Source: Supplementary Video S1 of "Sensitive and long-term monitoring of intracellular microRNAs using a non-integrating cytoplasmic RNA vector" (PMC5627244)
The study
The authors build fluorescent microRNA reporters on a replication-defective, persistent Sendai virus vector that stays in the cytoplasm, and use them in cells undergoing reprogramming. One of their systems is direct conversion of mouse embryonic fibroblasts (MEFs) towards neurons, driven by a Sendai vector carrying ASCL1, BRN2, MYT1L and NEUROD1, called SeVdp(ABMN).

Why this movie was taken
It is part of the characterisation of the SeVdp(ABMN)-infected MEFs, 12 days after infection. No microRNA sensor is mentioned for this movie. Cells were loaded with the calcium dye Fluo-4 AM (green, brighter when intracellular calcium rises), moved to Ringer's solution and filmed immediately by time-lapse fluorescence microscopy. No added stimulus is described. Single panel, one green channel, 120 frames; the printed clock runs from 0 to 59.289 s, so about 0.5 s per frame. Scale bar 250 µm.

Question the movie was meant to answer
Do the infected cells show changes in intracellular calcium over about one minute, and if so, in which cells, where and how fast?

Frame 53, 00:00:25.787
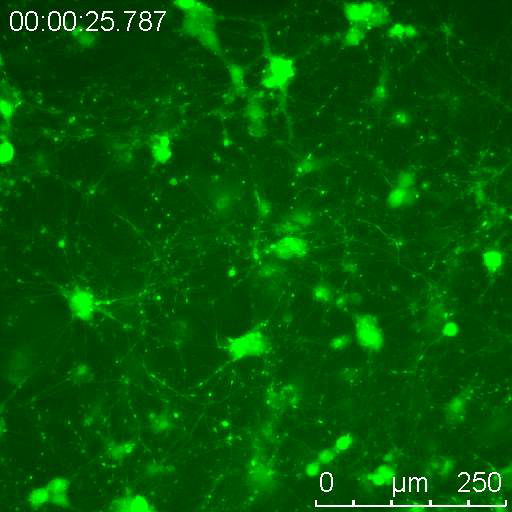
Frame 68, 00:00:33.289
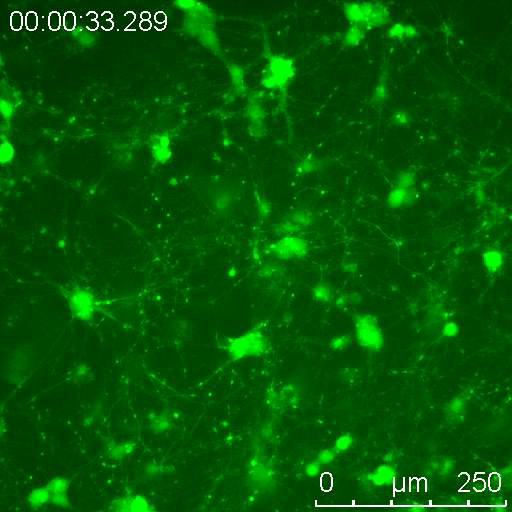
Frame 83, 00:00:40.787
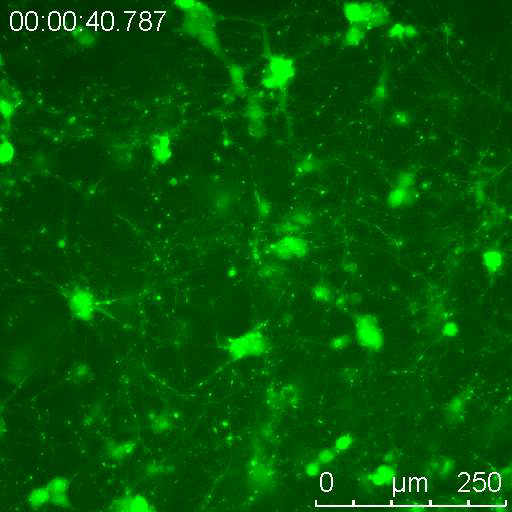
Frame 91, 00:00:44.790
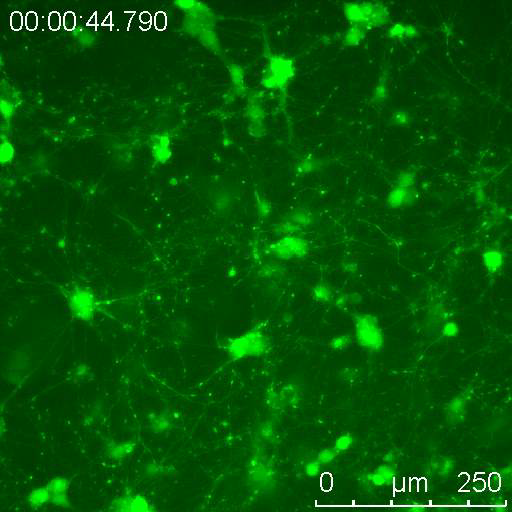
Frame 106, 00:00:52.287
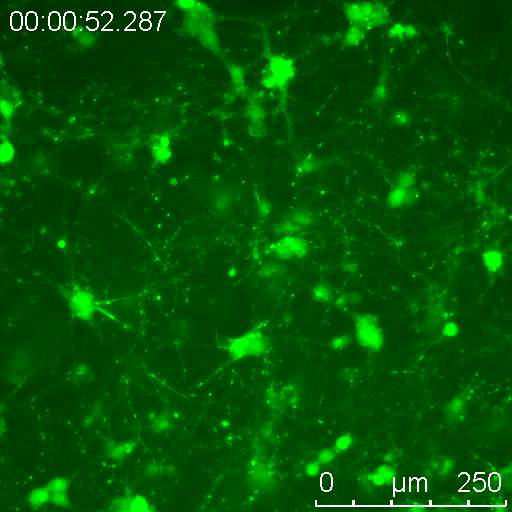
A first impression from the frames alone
Two touching cells alternate strictly for about 22 s and may be coupled, not independent. Seen, by combining the peak times in the notes: from 27.8 to 50.3 s the two bodies take turns without a miss. The first peaks at 27.8, 31.8, 35.8, 40.3, 43.8 and 49.8 s. Its neighbour peaks at 30.3, 34.3, 37.8, about 41.8, about 46.5 and 50.3 s. Before this the first body fired alone for about ten seconds while the neighbour was silent; after 50.3 s the neighbour fires twice in a row (50.3, about 53 s), so the pattern breaks. The notes read 'out of step' as independence, but unbroken alternation could also come from mutual inhibition, a shared input with refractoriness, or weak electrical coupling. Caution: two independent cells with a similar period of about 4 s can alternate by chance, and the lag from neighbour to first body lengthens (1.5, 1.5, 2.5, 2.0, 3.3 s), which favours drifting oscillators. The contact sheets are too sparse to re-measure every peak.

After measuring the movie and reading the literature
Two touching neuron-like cells alternate calcium pulses, probably by chance
In one pair of touching cells in a culture of fibroblasts turned into neurons, calcium pulses really do take turns for 12 pulses in a row, but two unconnected cells of similar rhythm would do this by luck, and the one hint of a link (9 of 12 pulses of the second cell come 2.0-2.5 seconds after the first) does not hold up in every test.

What cannot be settled comes first: this is one pair of cells in one minute of film, with no repeat, no stimulation and no blockers, so coupling and its mechanism are untested. The test that keeps slow changes in B's rhythm went against a link (p 0.13).

What is seen is solid. In a culture of mouse fibroblasts being converted to neurons, two touching bodies pulse with calcium. A fires at 27.3, 31.4, 35.2, 39.1, 43.4 and 49.1 s and B at 29.5, 33.7, 37.5, 41.4, 45.6 and 49.6 s, twelve events taking turns. Light leakage is about 1%, and the same trains appear within one frame in thin neurites far from the bodies. A's train maps onto a branched pattern and B's onto one long arc, probably axons of two cells, which is inference.

Taking turns is no evidence of a link. Independent 4 s rhythms alternate at least this long in 96% of simulations, and shuffling the intervals of both cells does so 47% of the time. Three of 12 B onsets nearly coincide with A, which strict mutual inhibition should prevent, and the lag from B to A does not cluster (best 6 of 15, p 0.17 or more). B was not silent earlier.

A different hint appeared. Nine of 12 B onsets come 4-5 frames (2.0-2.5 s) after A. Jittering B gives p 0.001-0.003 and shuffling 0.01-0.02; it is the strongest of 30 ordered pairs, and 4 of 7 onsets outside the run agree (1.6 expected, p 0.045). Against it: onsets read from the remote neurites give 8 of 12, with shuffle p 0.056-0.071; circular shifts give 0.04-0.08; regular independent oscillators give 0.02-0.61; 6 of 15 A events have no follower at that delay; and the delay was chosen after looking.

I judge independent rhythms most likely (about 75%) and one-way influence of A on B the leading rival (about 15%). The authors report only 'rapid calcium dynamics' and Fig. 2 and the supplement plot no calcium data. The two other movies opened are multi-day EGFP recordings. The nearest opened work shows asynchronous firing between bursts in cortical cultures, evoked responses in cells made with the same factors and antiphase bursting in a model with imposed inhibition. What is left as new is one alternating pair with a possible fixed delay; I found no matching report.

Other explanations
1. One-way influence of A on B after 2.0-2.5 s (rebound after inhibition, pacemaker reset, slow transmitter). About 15%. For: 9 of 12 B onsets (8 of 12 from remote neurites); 4 of 7 outside the run; smallest jitter p of 30 ordered pairs in whole frames (0.0015, next 0.064; roughly 0.045 after correction for 30); B intervals follow A's in the run (r 0.94, only 4 pairs). Against: 6 of 15 A events have no B onset at that delay (3.69, 7.10, 15.01, 19.04, 24.43, 49.10 s); rhythm-preserving tests are mostly not convincing; the delay is very long for a fast synapse.
2. Mutual inhibition. About 4%. Against: 3 near-synchronous onsets; B to A lags do not cluster in whole frames (best 6 of 15, jitter p 0.17-0.25, shuffle p 0.37; remote 5 of 15, p 0.48 or more); A fires regularly while B is silent.
3. Common input with refractoriness, or gap junctions. About 5%. For: 3 of 12 near-coincident onsets. Against: different trains, most onsets far apart. Untested by blockers.
4. Artefact (bleed, saturation, compression, lighting). Under 1%. Against: about 1% leakage; same trains in remote neurites; none of 10 time-shifted null maps has more than 2 pixels above r 0.4, versus 6,485 (A) and 1,208 (B).
5. Dye-induced spiking may contribute to each rhythm (Fluo-4 can do this in SCN cells, PMC2835761); not testable here, and it would not explain a relation between cells.

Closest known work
Nearest opened: PMC3866384 (read in passages), cortical cultures with fairly regular bursts and sparse asynchronous firing between them. Same kind of spontaneous activity; no alternating pair in the passages read.
PMC4021617 (read in passages): marmoset fibroblasts converted with the same four factors, Fluo-4 AM; responses were evoked by KCl or field stimulation. No alternation in the passages read.
PMC10884300 (read in passages): model of antiphase bursting in two reciprocally inhibitory neurons; there the coupling is imposed.
PMC2835761 (read in passages): Fluo-4 loading can induce calcium spikes in SCN neurons; a caution.
PMC5627244 (source, read in passages): 'rapid calcium dynamics' only.
PMC12607754 (abstract opening only, not opened): synchronous oscillations near 0.2 Hz in human LUHMES neurons, gap-junction based by title.
Left as new: one pair of fibroblast-derived cells with a 12-event alternation and a possible fixed A to B delay. No matching report was found in 10 searches of the open literature.

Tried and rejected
Alternation as evidence of coupling: common by chance.
A 0.06 s lag precision: finer than the 0.5 s sampling. Continuous-time p values (0.0007 and below) were replaced by whole-frame tests, since half-rise times are partly quantised.
Single-frame lag bin: p 0.07-0.24, not significant.
My first report gave a continuous-time result for B to A; it is now redone in whole frames: no clustering (soma p 0.17-0.37, circular 0.66).
Remote-neurite onsets: weaken the A to B hint to 8 of 12 and shuffle p 0.056-0.071.
Within-block shuffle of B only: p 0.13.
Method check: the jitter test detects 91% of simulated locked pairs and passes 7% of independent ones at p 0.05, 1.3% at p 0.005, so it is sensitive and slightly liberal.
Circular shifts of 50-55 frames match the observed count.
First seed plot failed from an indexing bug, redone.
Not possible: propagation direction at 0.5 s per frame.

